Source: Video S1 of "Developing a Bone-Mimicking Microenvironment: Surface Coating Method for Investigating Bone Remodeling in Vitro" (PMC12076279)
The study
The authors coat cell culture plastic with a thin layer (about 1 µm) of carbonated apatitic calcium phosphate and type I collagen, deposited from 10× simulated body fluid. They grow human bone cells on it and test it as a substrate for measuring mineral formation and resorption.

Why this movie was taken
It is part of the assay development, in which osteoclasts alone are followed live on the coating. The osteoclasts are derived from human bone marrow mononuclear cells using M-CSF and RANKL. The coating was prestained with Calcein Green, a fluorescent mineral dye, but this file is the grey phase contrast view, so no colour or marker is shown; a separate video shows the fluorescence. Single panel with black side borders. Images were taken every 20 min for 22 h at 37 °C and 5% CO2; many frames in the file are repeats. No clock or scale bar is visible in the frames supplied.

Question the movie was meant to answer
What do the osteoclasts do on the coating over 22 h, and does the coating change, where and by how much?

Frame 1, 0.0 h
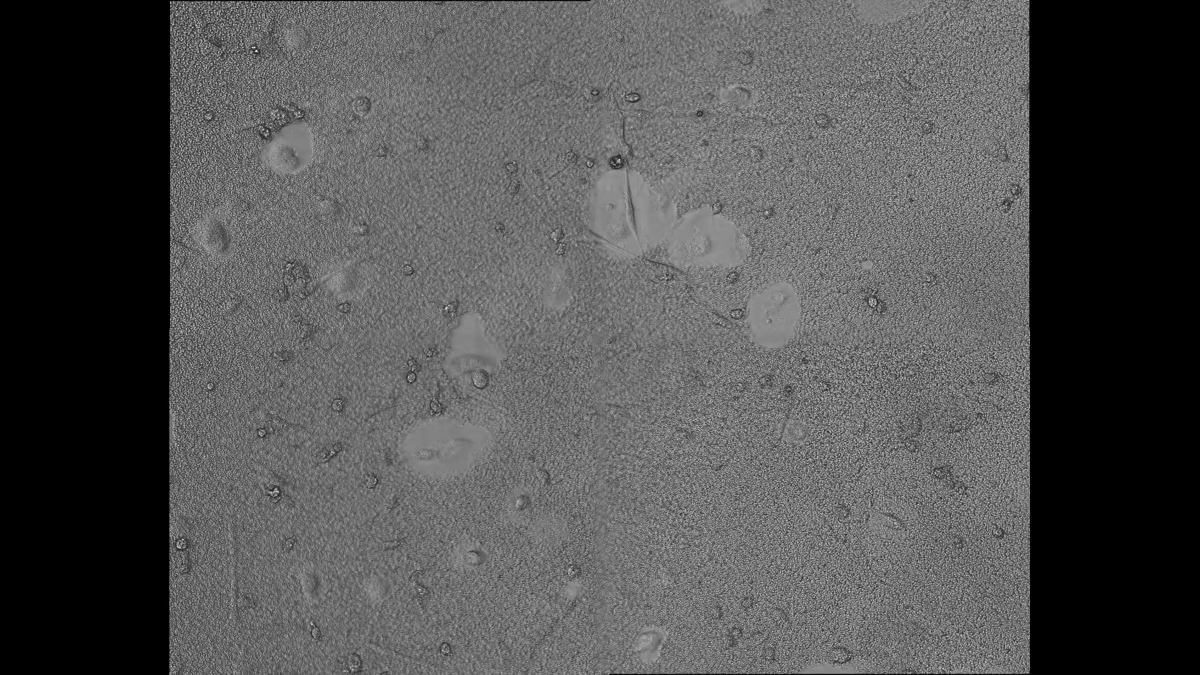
Osteoclasts are multinucleated cells made when M-CSF keeps monocyte precursors alive and RANKL drives them to fuse. On mineral they are known to form an actin-rich sealing zone around a ruffled membrane. There, V-ATPase proton pumps and chloride channels acidify the space beneath the cell and dissolve apatite, while secreted cathepsin K digests the exposed collagen. Here the substrate is only about 1 µm thick, so a cell could strip it to the plastic rather than dig a deep pit. The experiment asks whether mineral disappears only where osteoclasts work, and whether they move on and clear more.

Resorption has probably already begun. The intact coating gives a fine granular texture across most of the field, but about half a dozen prominent, sharply bounded patches have lost it, the largest being a joined pair. Several patches hold a raised, granular body, probably the nucleus-rich centre of a spread osteoclast, so cell and cleared area may largely coincide. One frame cannot exclude a flat cell masking intact mineral; grain that stays absent after a cell leaves would show true removal. Fainter patches may be thinned coating or thin cells. Many small round cells, probably unfused precursors or dying cells, sit on intact coating, and a few thin, spindle-shaped cells cross it, one spanning the largest patch.

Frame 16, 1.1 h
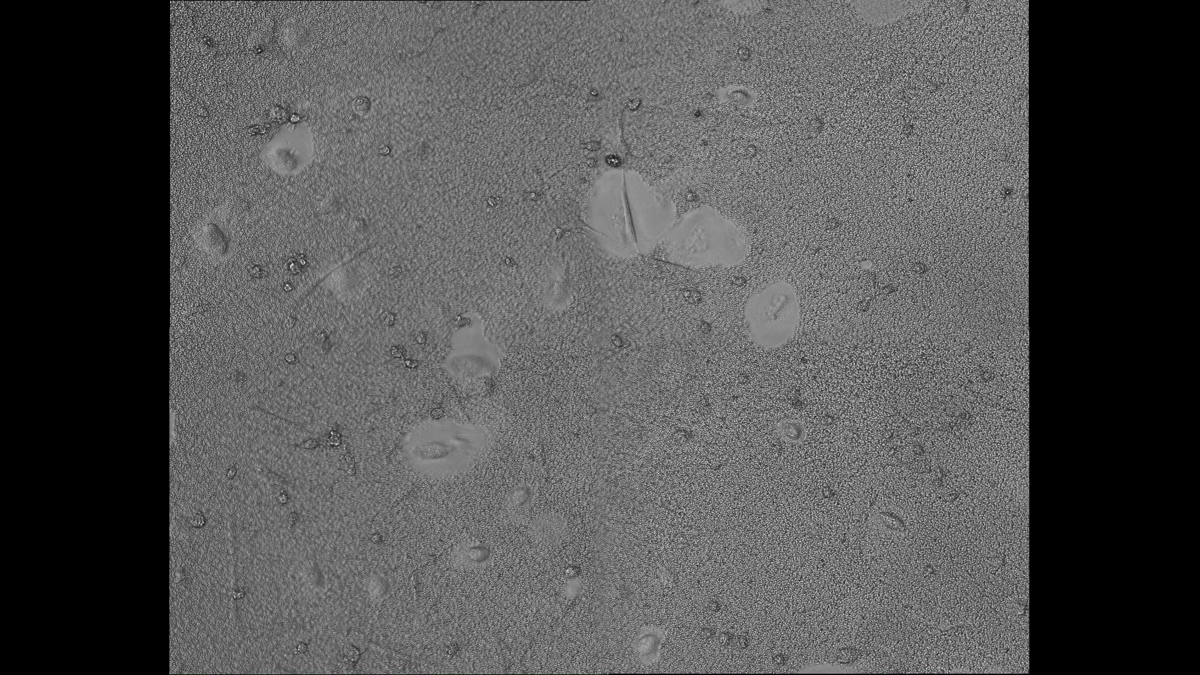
The osteoclasts remodel themselves during this first hour, but clear little or no additional coating. The raised bodies inside the patches change shape and orientation, most clearly in the isolated oval patch beside the joined pair and in the broad patch lower down, while the patch outlines barely move. A fixed edge around a shifting cell favours a true boundary in the coating over the outline of a cell, though a thin, stationary cell margin could still line it. Any dissolution is therefore too slow to see here, or is thinning mineral without yet breaking through.

The small round cells are far more mobile. They change position between images, and one cluster to the right of the oval patch loosens into separate cells. My suggestion that they are dying now fits poorly for many of them; they are probably motile monocyte or macrophage-like precursors, although some could be drifting. The coating they leave stays granular, so their passage alone does not visibly strip it.

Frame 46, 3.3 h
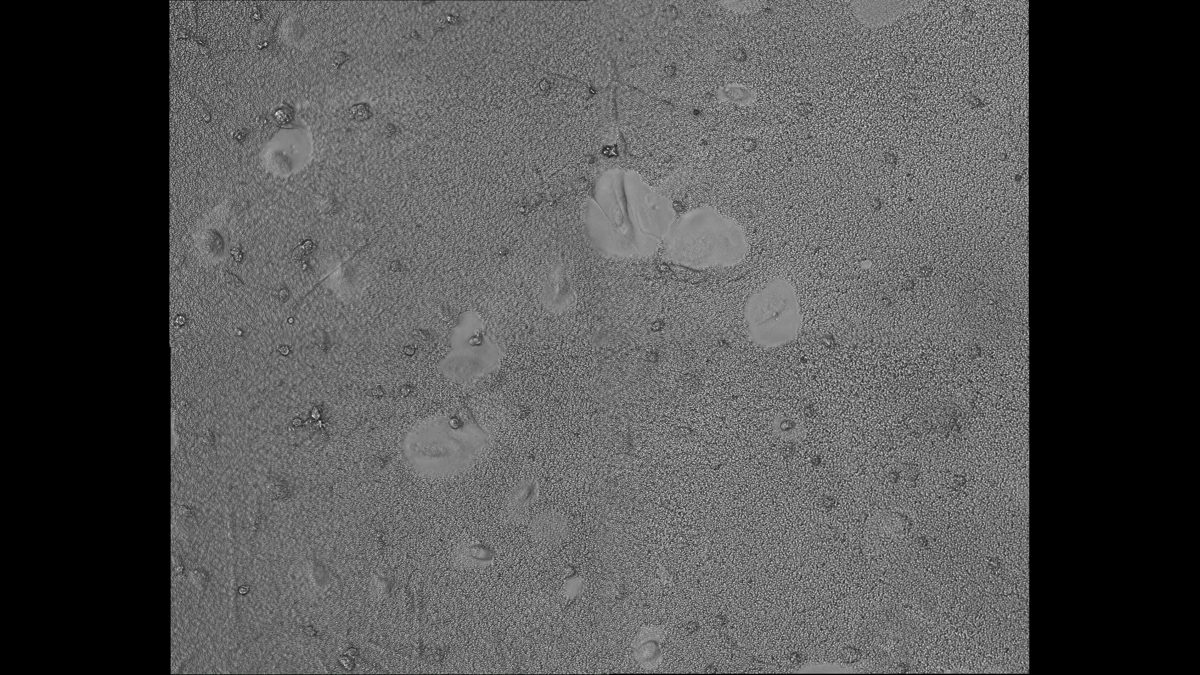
The osteoclasts mostly reshape in place, while resorption creeps outward at a few margins over these two hours. In the isolated oval patch, the raised granular body sinks to a small spot with a thin line. The bodies in the broad lower patch and the right half of the joined pair also become fainter. The cells are probably spreading and thinning, though partial withdrawal is possible. Most patch edges hold nearly still and grain does not return as the bodies flatten, which strengthens the case for missing coating.

Smooth ground in the narrow-necked patch bulges at the lower left, adding roughly a tenth to its area. The calcein view of the same field shows only a 2% loss there, so the cell is mainly spreading ahead of dissolution. The joined pair gains about 4% in both views, a small but real advance.

The cell crossing the largest patch becomes broader and less spindle-like. Small round cells keep exploring: one shifts down inside the narrow-necked patch and another moves onto the broad one. A cluster left of the broad patch repeatedly rearranges without visibly merging into a larger cell, so contact here is not evidence of fusion.

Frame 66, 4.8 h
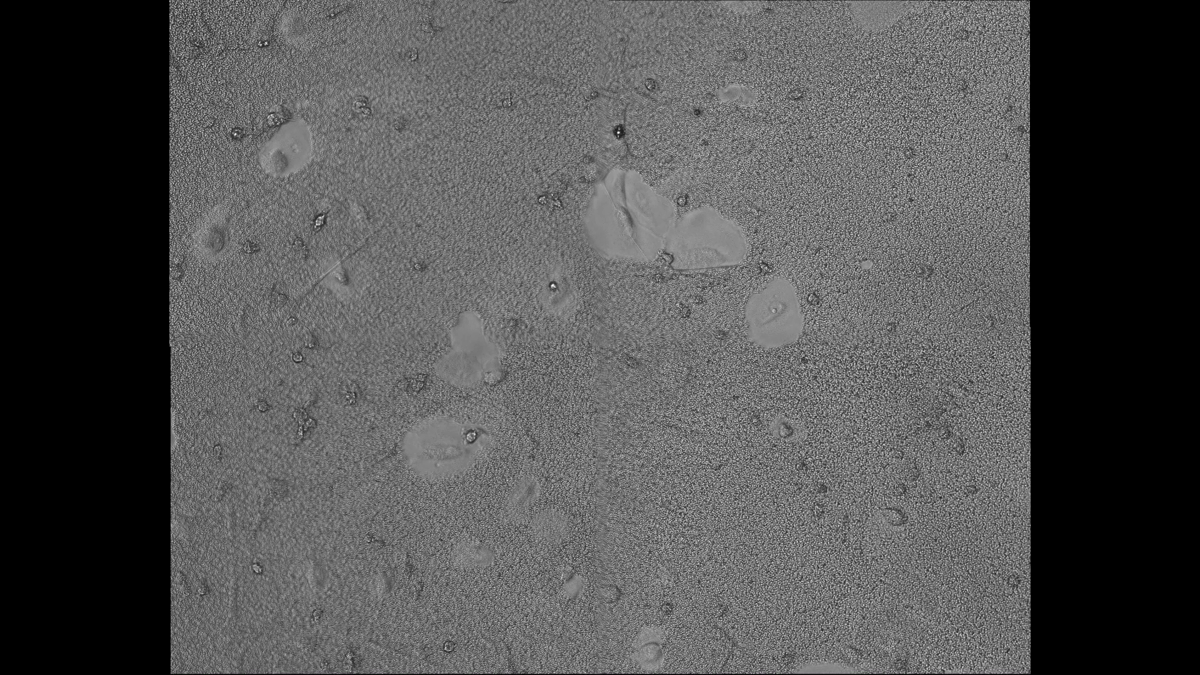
The osteoclasts alternate between flattened and raised shapes, and the narrow-necked patch now clearly enlarges. In the isolated oval patch, the cell that had sunk to a spot and thin line regains a rounded central body by about 4 h and keeps it. The earlier flattening was therefore reversible spreading, not departure.

In the narrow-necked patch, the shaded body flattens and smooth ground swells at the lower left, reaching about 30% more area than at the start. Calcein begins to fade under this new lobe, so dissolution follows the spreading cell. A smooth zone cut by the upper right edge of the field also advances downward.

The raised body in the small patch below the broad one fades, yet the pale area remains, consistent with thinned mineral under a flattened cell. The tiny grain-free spot beyond the oval patch holds its size with no visible cell, arguing against general crumbling.

The cell crossing the largest patch narrows into a spindle again, and a thin process is drawn straight along the joined pair's lower edge, probably under tension. A small round cell crosses the narrow-necked patch and leaves over its right edge, while a larger, smoother cell that had flattened at the lower right margin rounds up again.

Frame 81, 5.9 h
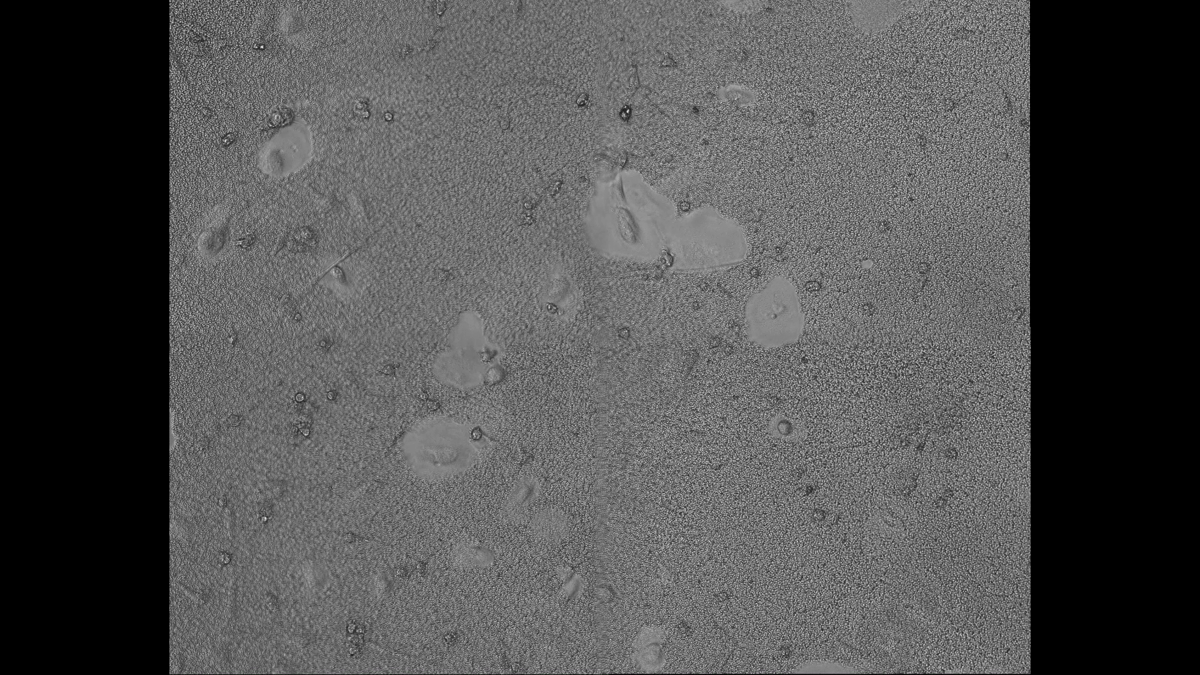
The osteoclasts run through another shape cycle, with only slight resorption. In the isolated oval patch, the raised cell body persists to about 5.1 h, then collapses again to a small spot by 5.5 h. This second flattening at the same site supports a resident cell that repeatedly spreads and contracts, probably by actomyosin remodeling. The cell in the largest patch goes the other way, its spindle shortening into a thicker oval body, while the straight process along the joined pair's lower edge becomes less distinct, as if tension were easing. Major patch edges move by only a few percent, but the narrow-necked patch keeps its lower-left lobe and calcein fades further beneath it, so that bulge is becoming true clearing.

The raised oval cell at far lower right fades within about 20 min, leaving a faint, finely grained zone. The calcein view shows that most of the dye was already gone here at 0.0 h. Grain can therefore remain over coating that has lost much of its mineral, and visible grain alone does not mean an intact layer.

The cluster left of the broad patch tightens by 5.1 h, then loosens into separate cells, again without evident fusion.

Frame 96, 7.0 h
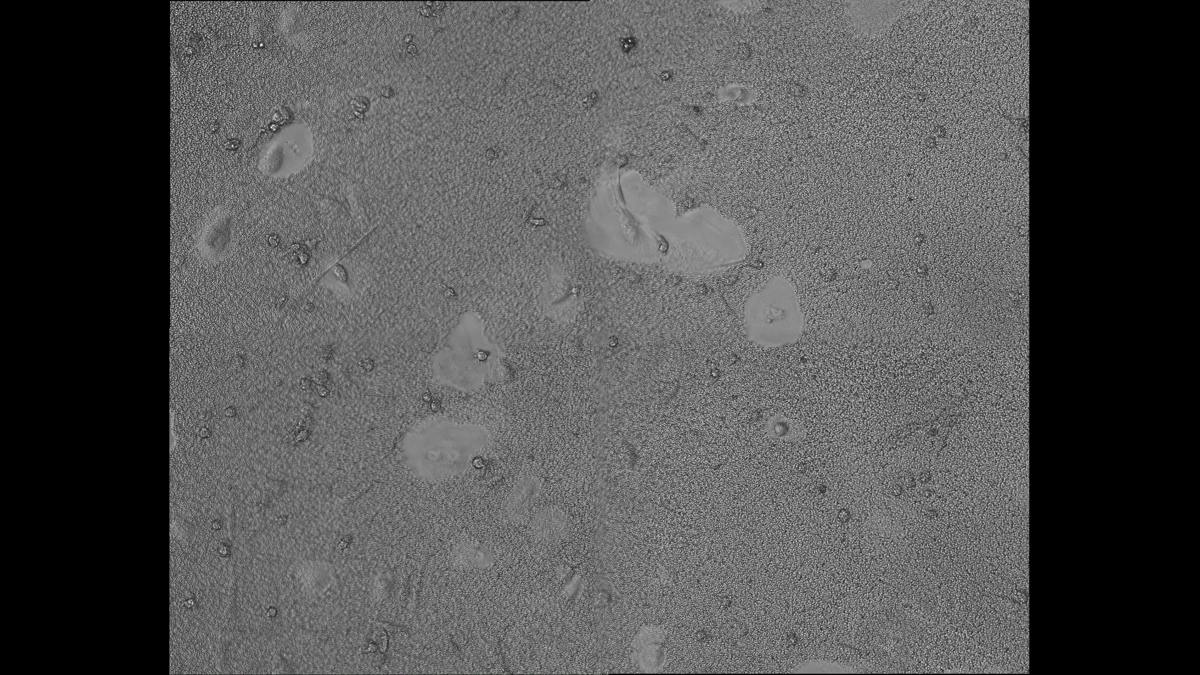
The osteoclasts keep cycling between contracted and spread shapes while some cleared areas advance slowly. In the broad lower patch, the faint cell gathers into a sharp oval body by 6.2 h, holds it at 6.6 h, then flattens by 7.0 h, leaving two small round bumps. These may be separate nuclear clusters within one spread osteoclast, or two cells. The cell in the largest patch elongates by 6.2 h and then spreads into a broader, less distinct body. These changes take well under an hour, fitting cytoskeletal remodeling rather than mineral loss.

The narrow-necked patch gains a further 5 to 8% at its lower left, where calcein continues to fall. The rounded cell below the isolated oval patch is also resorbing: its pale surround extends on the side away from the oval's advancing neighbours, toward the field centre, and its dye-poor area is now nearly half again as large as at the start. The zone at the upper right edge advances by about a tenth.

The broad patch's right shoulder looks slightly wider after a small round cell leaves it, but this ground was already low in calcein, so a thin lamella over old clearing is likely. Small round cells also move within the joined and narrow-necked patches, so cleared areas remain accessible to them.

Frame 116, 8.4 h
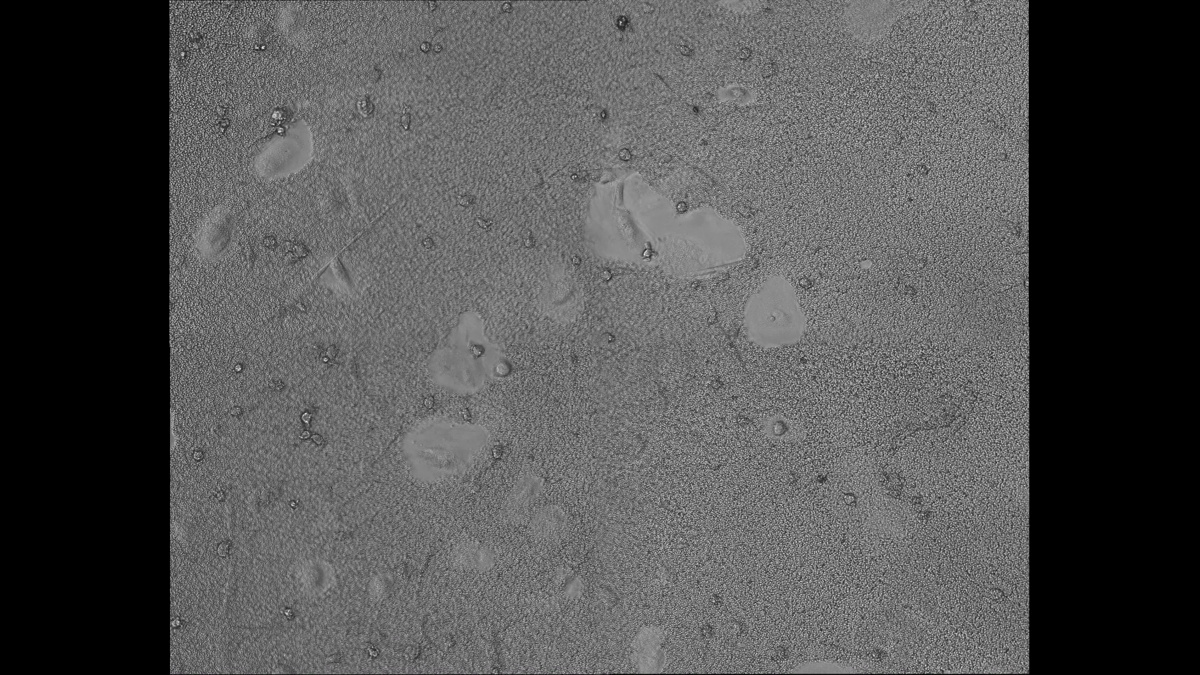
The osteoclasts keep contracting and spreading, several cleared areas grow, and one osteoclast starts on new coating. In the broad lower patch, the two bumps give way to a line at 7.5 h, then a single oval body by 7.7 h that flattens again by 8.4 h. This favors one multinucleated cell regrouping its contents over two cells, though nuclei are not resolved here.

The narrow-necked patch and the zone at the upper right edge advance by about 5 to 18%, with matching calcein loss. At far lower right, a faint smooth area appears by 7.7 h beside the old dye-poor site of the cell that flattened. That cell has probably spread or crawled onto fresh coating, because calcein then starts to fall there but not at the old site.

In the upper-left patch, the raised body fades by 7.7 h, leaving smooth ground where it sat; its lower-left margin ends slightly farther out, and calcein loss there supports dissolution. The smooth cell at the narrow-necked patch's right margin rounds up again after flattening.

On granular coating nearby, an anchored cell lengthens its straight process as its body flattens, probably by extending and pulling on adhesions. The small round cells regroup without evident fusion.

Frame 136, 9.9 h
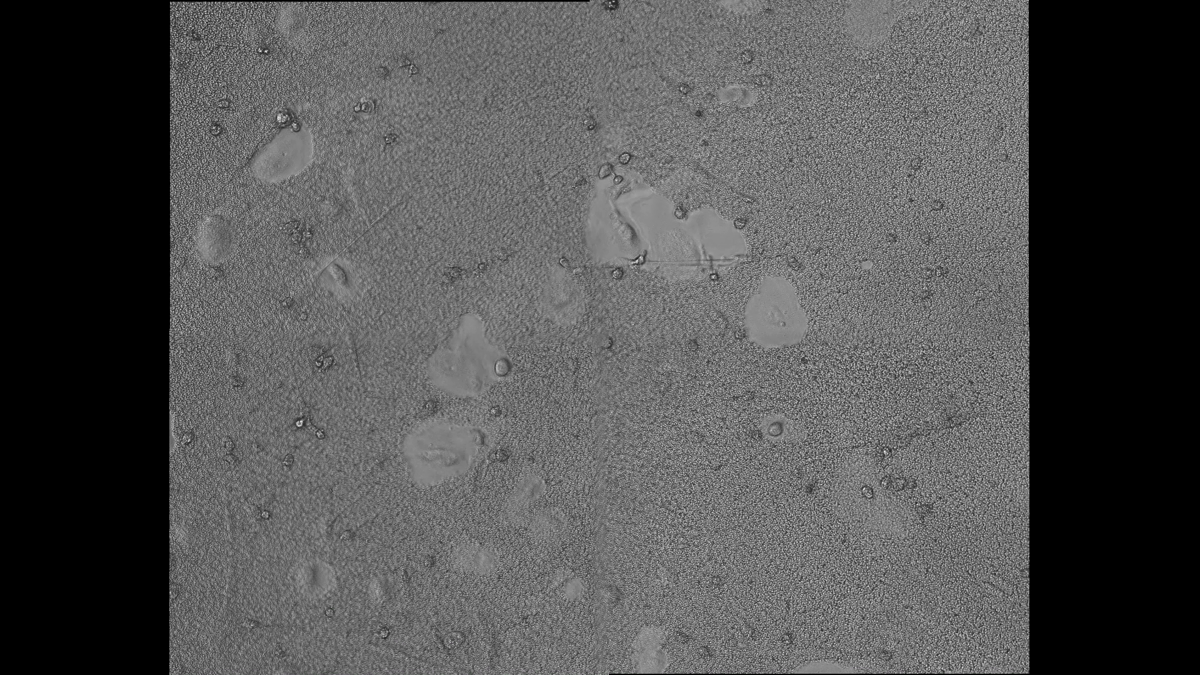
The osteoclasts redistribute tension and cell volume, and resorption spreads at several fronts. In the joined pair, a stout branched ridge rises in the left half, and the granular area in the right half, present for some hours, shrinks to a small island. The process along the lower edge pulls into a straight chord, with pale ground persisting outside it. The island lies on ground already poor in calcein, so it is probably the granular, thickened part of a cell, not returning mineral.

In the broad lower patch, the oval body re-forms by 8.9 h, lasts to 9.7 h, then flattens by 9.9 h, repeating its cycle, as the lower margin begins to advance. The narrow-necked patch gains about another 5%, and the rounded cell below the isolated oval patch extends its pale zone further to one side. The anchored cell on granular coating regains an oval body as its straight process fades, so that extension was reversible.

Small round cells leave the narrow-necked patch by 9.7 h and no grain returns beneath them. At lower right, others gather around the faint smooth zone as it grows. Calcein there falls to about half its starting level, so coating is thinning beneath the flat osteoclast-like cell at its new site.

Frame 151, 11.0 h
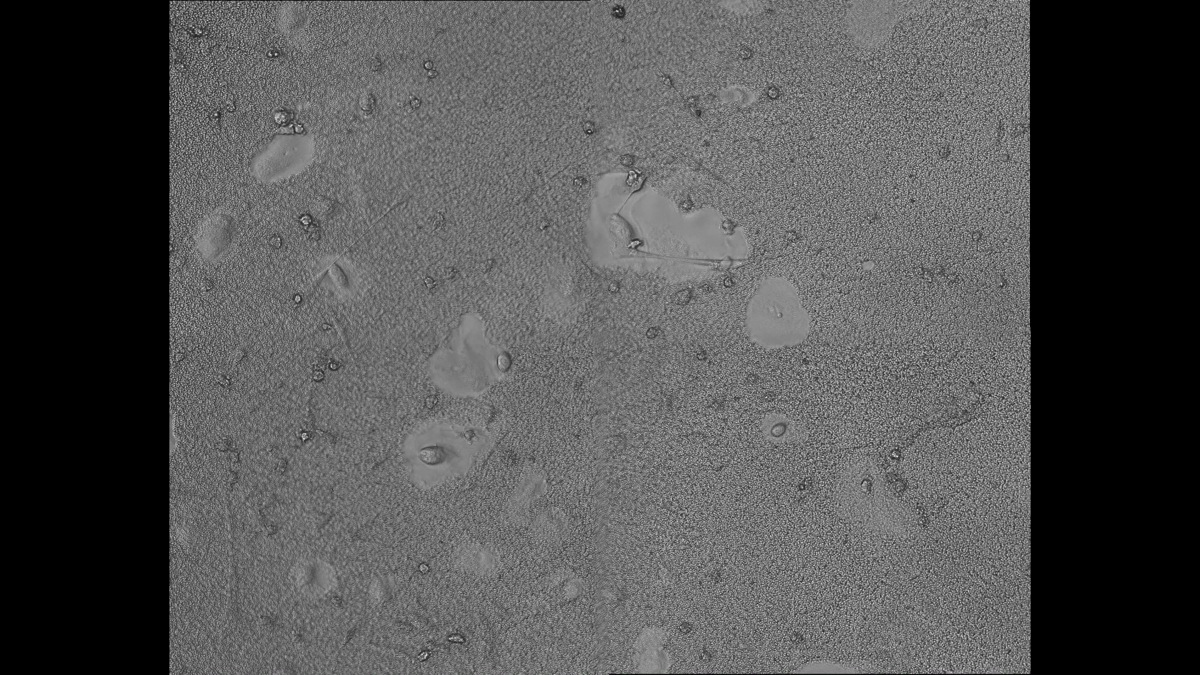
The osteoclasts redistribute tension again, while the flat cell at lower right strips coating fastest. In the joined pair, the granular island fades from 10.3 h and mostly smooth ground replaces it, supporting a thickened cell body rather than residual coating. The ridge in the left half rounds into an oval body by 11.0 h, tethered by a thin strand to small cells at the upper margin. Its lower process now slants across cleared ground, showing that this process is a cell structure and not the coating's edge.

The patch's left border looks almost straight, but it lies along an image-tile seam, so its shape cannot be read as lamella or mineral edge. The broad lower patch extends at its right shoulder into a straight-sided point, while its oval body re-forms by 10.3 h and persists. That shoulder was already low in calcein, so a lamella stretched between adhesions over old clearing is the better reading.

The lower-right zone grows and loses contrast as nearby small cells shift. Its calcein-poor area rises by more than half in this hour, showing that mineral is being removed under a flat resident cell. The zone at the upper right edge continues to advance, now more slowly.

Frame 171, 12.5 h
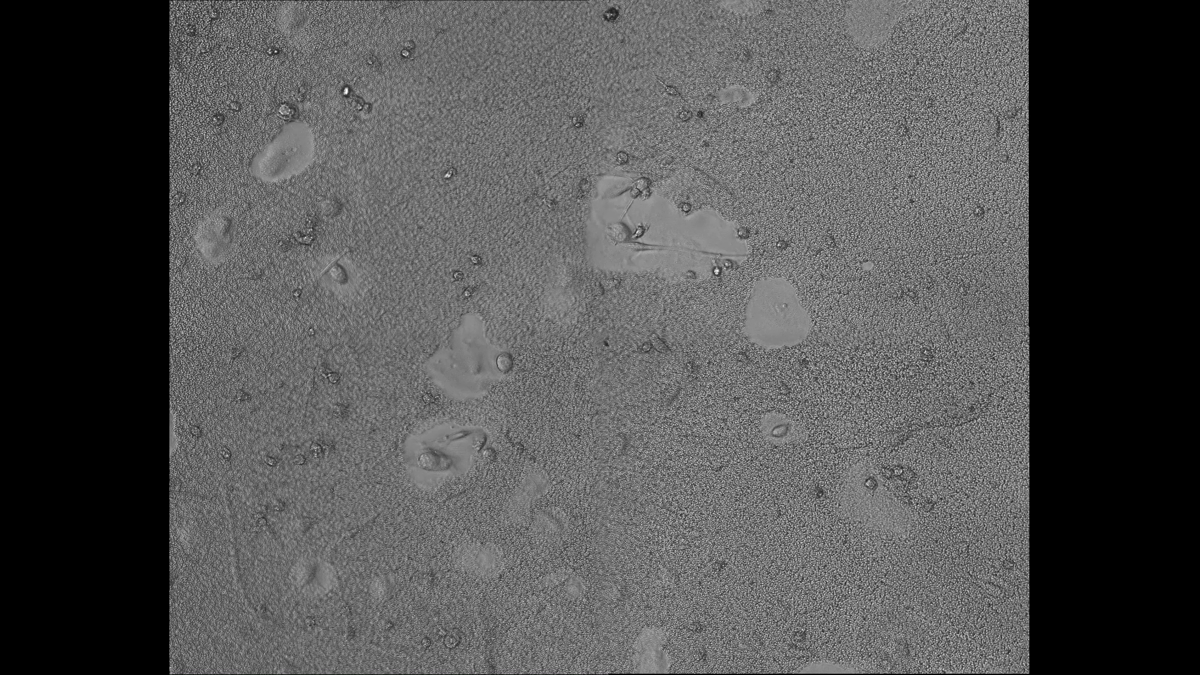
The osteoclasts keep contracting within cleared ground, and the lower-right cell completes much of its new clearing. Its zone, faint at 11.0 h, now stands out as a smooth area as grain fades and calcein drops to about a fifth of the surrounding level. Mineral loss under a flat cell thus becomes visible in phase contrast only once most of the mineral is gone.

The isolated oval patch extends its right margin while its left border holds, and calcein fades at the moving edge. In the upper-left patch, the straight upper margin becomes convex where small round cells had sat, but the calcein-poor area hardly grows, so a spreading lamella or ground exposed by their departure fits better than new clearing.

In the joined pair, the main body rounds up while its strand to the upper small cells persists. The lower processes draw into a taut line toward the right tip, probably under actomyosin tension. The lower-left corner fills out and its calcein begins to fall.

In the broad patch, a slender cell appears by 11.5 h and bends into a curve with a rounded end by 12.5 h. The straight-sided shoulder beside it becomes less distinct, favoring a retracting lamella.

